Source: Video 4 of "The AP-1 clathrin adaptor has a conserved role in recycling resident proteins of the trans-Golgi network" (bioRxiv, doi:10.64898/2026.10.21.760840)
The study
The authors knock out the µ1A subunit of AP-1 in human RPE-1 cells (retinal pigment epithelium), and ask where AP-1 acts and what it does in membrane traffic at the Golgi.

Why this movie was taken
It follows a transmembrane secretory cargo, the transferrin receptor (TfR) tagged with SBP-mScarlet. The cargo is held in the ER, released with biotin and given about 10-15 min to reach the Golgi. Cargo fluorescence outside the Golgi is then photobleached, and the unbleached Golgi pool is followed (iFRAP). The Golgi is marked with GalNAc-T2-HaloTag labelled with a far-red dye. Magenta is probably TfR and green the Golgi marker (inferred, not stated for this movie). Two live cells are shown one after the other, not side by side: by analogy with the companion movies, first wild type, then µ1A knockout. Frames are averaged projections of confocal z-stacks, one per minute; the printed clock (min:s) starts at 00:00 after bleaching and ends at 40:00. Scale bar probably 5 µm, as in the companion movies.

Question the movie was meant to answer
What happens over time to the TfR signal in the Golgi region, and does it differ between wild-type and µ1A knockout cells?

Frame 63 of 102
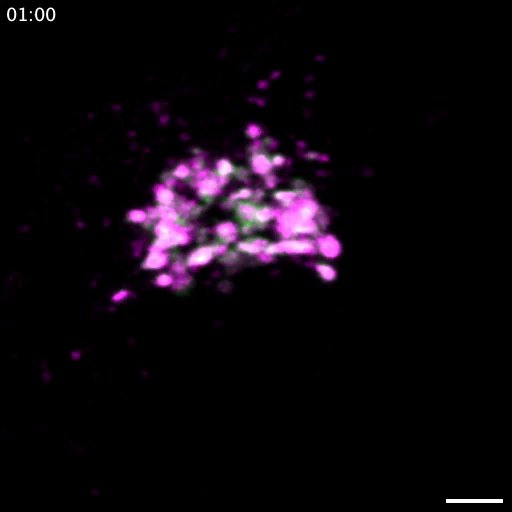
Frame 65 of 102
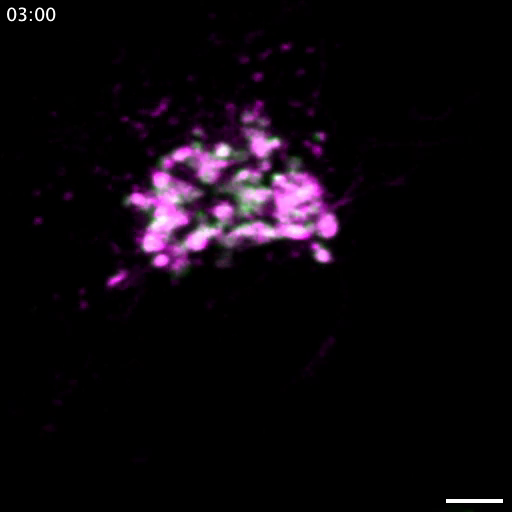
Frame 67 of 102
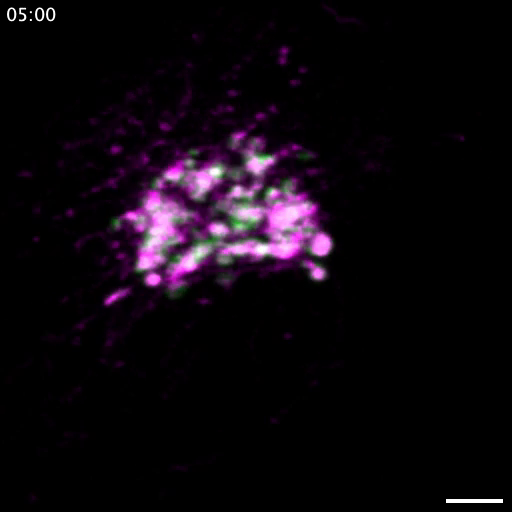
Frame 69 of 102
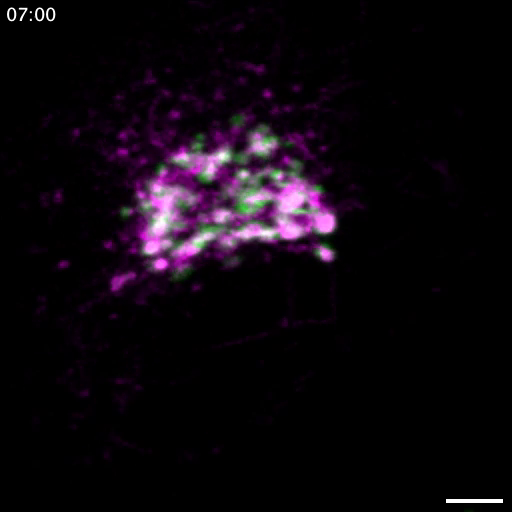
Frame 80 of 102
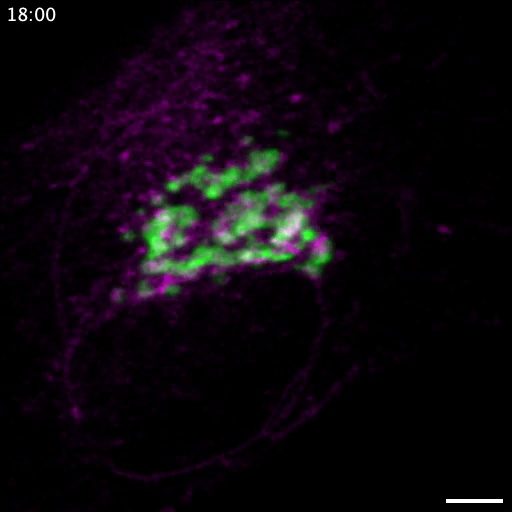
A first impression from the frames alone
A branched TfR tubule over 40 µm long nearly encircles the nucleus, persists about ten minutes and then disappears within a minute. Frames show a TfR strand without detectable GalNAc-T2 leaving the nuclear corner from 8 min, branching, following the nuclear outline and still nearly complete at 18 min. By 19 min only segments remain. The wild-type tubule was about 5-10 µm long and visible for about five minutes. Published HeLa work links µ1A loss to long perinuclear tubules [PMC11567898]. Here, long attachment to one exit domain and the sudden loss suggest pulling without timely scission, followed by collective breakage or retraction. One cell per genotype cannot prove the link.

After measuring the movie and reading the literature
Long cargo tubule circles nucleus without AP-1
In one cell lacking the AP-1 adaptor, newly made transferrin receptor fills a forked membrane strand over 40 micrometres long that runs from the Golgi most of the way round the nucleus, grows and lasts about nine minutes, dims and then breaks up; the authors already show this same strand in their Figure 1F.

Untested first: this movie cannot show that AP-1 loss caused the strand or how it ended. It has one knockout TfR cell, no rescue, no microtubule or scission marker and one frame per minute.

What is seen is clear. Newly made cargo normally leaves the Golgi in short carriers. Here transferrin receptor fills a thin strand rooted at one Golgi corner. It is a stub at 8-9 min, 27 µm at 10 min and over 40 µm from 12 to 18 min, at one point leaving the field. A tracer run on every frame finds a near-continuous path at 11-18 min (0.88-1.00 above flank) against 0.35-0.51 before outgrowth. GalNAc-T2 is not detectable in it. The strand forks and forms a loop, leaves the nuclear outline at 12-13 min, and is not envelope or cell edge.

The end is less sudden than first described. Relative to the Golgi, the middle arc dims from 0.27 to 0.17 between 15 and 18 min and is gone at 19 min, while a stub remains at the base (the automatic tracer missed that stub). The Golgi marker is steady, but the cell outline moves, so breakage, retraction, emptying and local defocus are not separated.

Does it repeat? The extreme form is 1 of 5 knockout cells viewed and 0 of 7 wild-type cells. Shorter attached strands over about 10 µm occur in both furin knockout cells, one lasting only about 5-6 min. The TfR knockout cell of Video 3 shows about 8 µm for 2 min. The wild-type cell of this movie reaches about 5-11 µm, so the contrast is one of degree. Two biases matter: wild-type Golgi loses cargo sooner, and the supplied ESCargo video hides tubules that the paper prints.

The source paper has the finding: Figure 1F is this cell at 15:00, with contrast raised, and the text calls tubules often visible in knockout and rarely in wild type. Figure 8 adds only export curves. The nearest earlier paper, PMC11567898, reports long perinuclear tubules holding TfR cargo after µ1A knockout and proposes a fission defect; PMC13408501 proposes impaired detachment. The scission explanation is thus already published and is not tested here.

What is left as new is the time course of a single tubule. The next step is to score length, lifetime and site of loss in the authors' 11 knockout and 7 wild-type TfR recordings at full bit depth, normalised to Golgi TfR.

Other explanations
1. Similar strands occur in wild type but are dim (15 %): WT Golgi TfR falls 90 to 46 at 8-12 min against 161 to 123 in the knockout, so visibility is biased; WT does reach about 11 µm. Against: at 0-4 min the WT Golgi is as bright and no long strand is seen.
2. Chance or overexpression explains the extreme length (30 % for the length and lifetime, 10-15 % for tubulation as a whole): supported by 0 of 4 other knockout cells showing it.
3. Nuclear envelope, cell edge or separate carriers (under 5 %): grows from the Golgi, leaves the nuclear outline at frames 74-75, forks, traced gaps up to 1.6 µm, or 3.5 µm with the free tracer. The strand at lower right in frames 82-84 does follow the cell edge and is not counted.
4. Local defocus or cell movement causes the last step (15-20 %): Golgi steady, but the outline moves.
5. Cargo emptying rather than breakage or retraction (about 35 % as a main contributor): base brightness tracks Golgi TfR, but the mid-arc ratio falls from 0.17 to zero in one frame, while the Golgi falls 6 %, which emptying alone explains poorly.

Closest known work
Nearest: PMC11567898 (opened by passages; Stockhammer 2024, HeLa): µ1A knockout gives long aberrant ARF1/Rab11 perinuclear tubules retaining TfR- and TNF-RUSH cargo, delayed export, attributed to a fission/maturation defect. Same subunit, cargo, phenotype and explanation; differs in cell type and in marking of the tubules.
PMC13408501 (opened by passages; Takiguchi 2026): numerous Golgi tubules during cargo export in AP-1G double and AP-1 quadruple knockouts, EM connection to the TGN, AP-1 proposed for scission. Differs in cargo and method.
PMC5665954 (abstract only): RAB6 carriers, fission at Golgi hotspots through KIF20A and myosin; not AP-1.
Left as new: only the minute-by-minute history of one tubule (about 9-10 min, loop, mid-arc loss), not found in the passages read.

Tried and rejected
Automatic longest-ridge detection: spans of 29-39 µm in knockout frames 73-79, under 10 µm in WT, but it keeps returning 21-31 µm after the strand has gone because haze merges, so not used for lifetime. Fixed corridor for the lower arc lost the strand as it moved; replaced by a wide profile and a free tracer with before/after controls; the latter fails at frames 72, 81 (base) and 83-85, as stated. Boosting Video 2 did not recover the printed tubules. Focus metric in a check printed too coarsely to inform. The idea that the ten-minute life is typical of knockout tubules was dropped after Video 7.

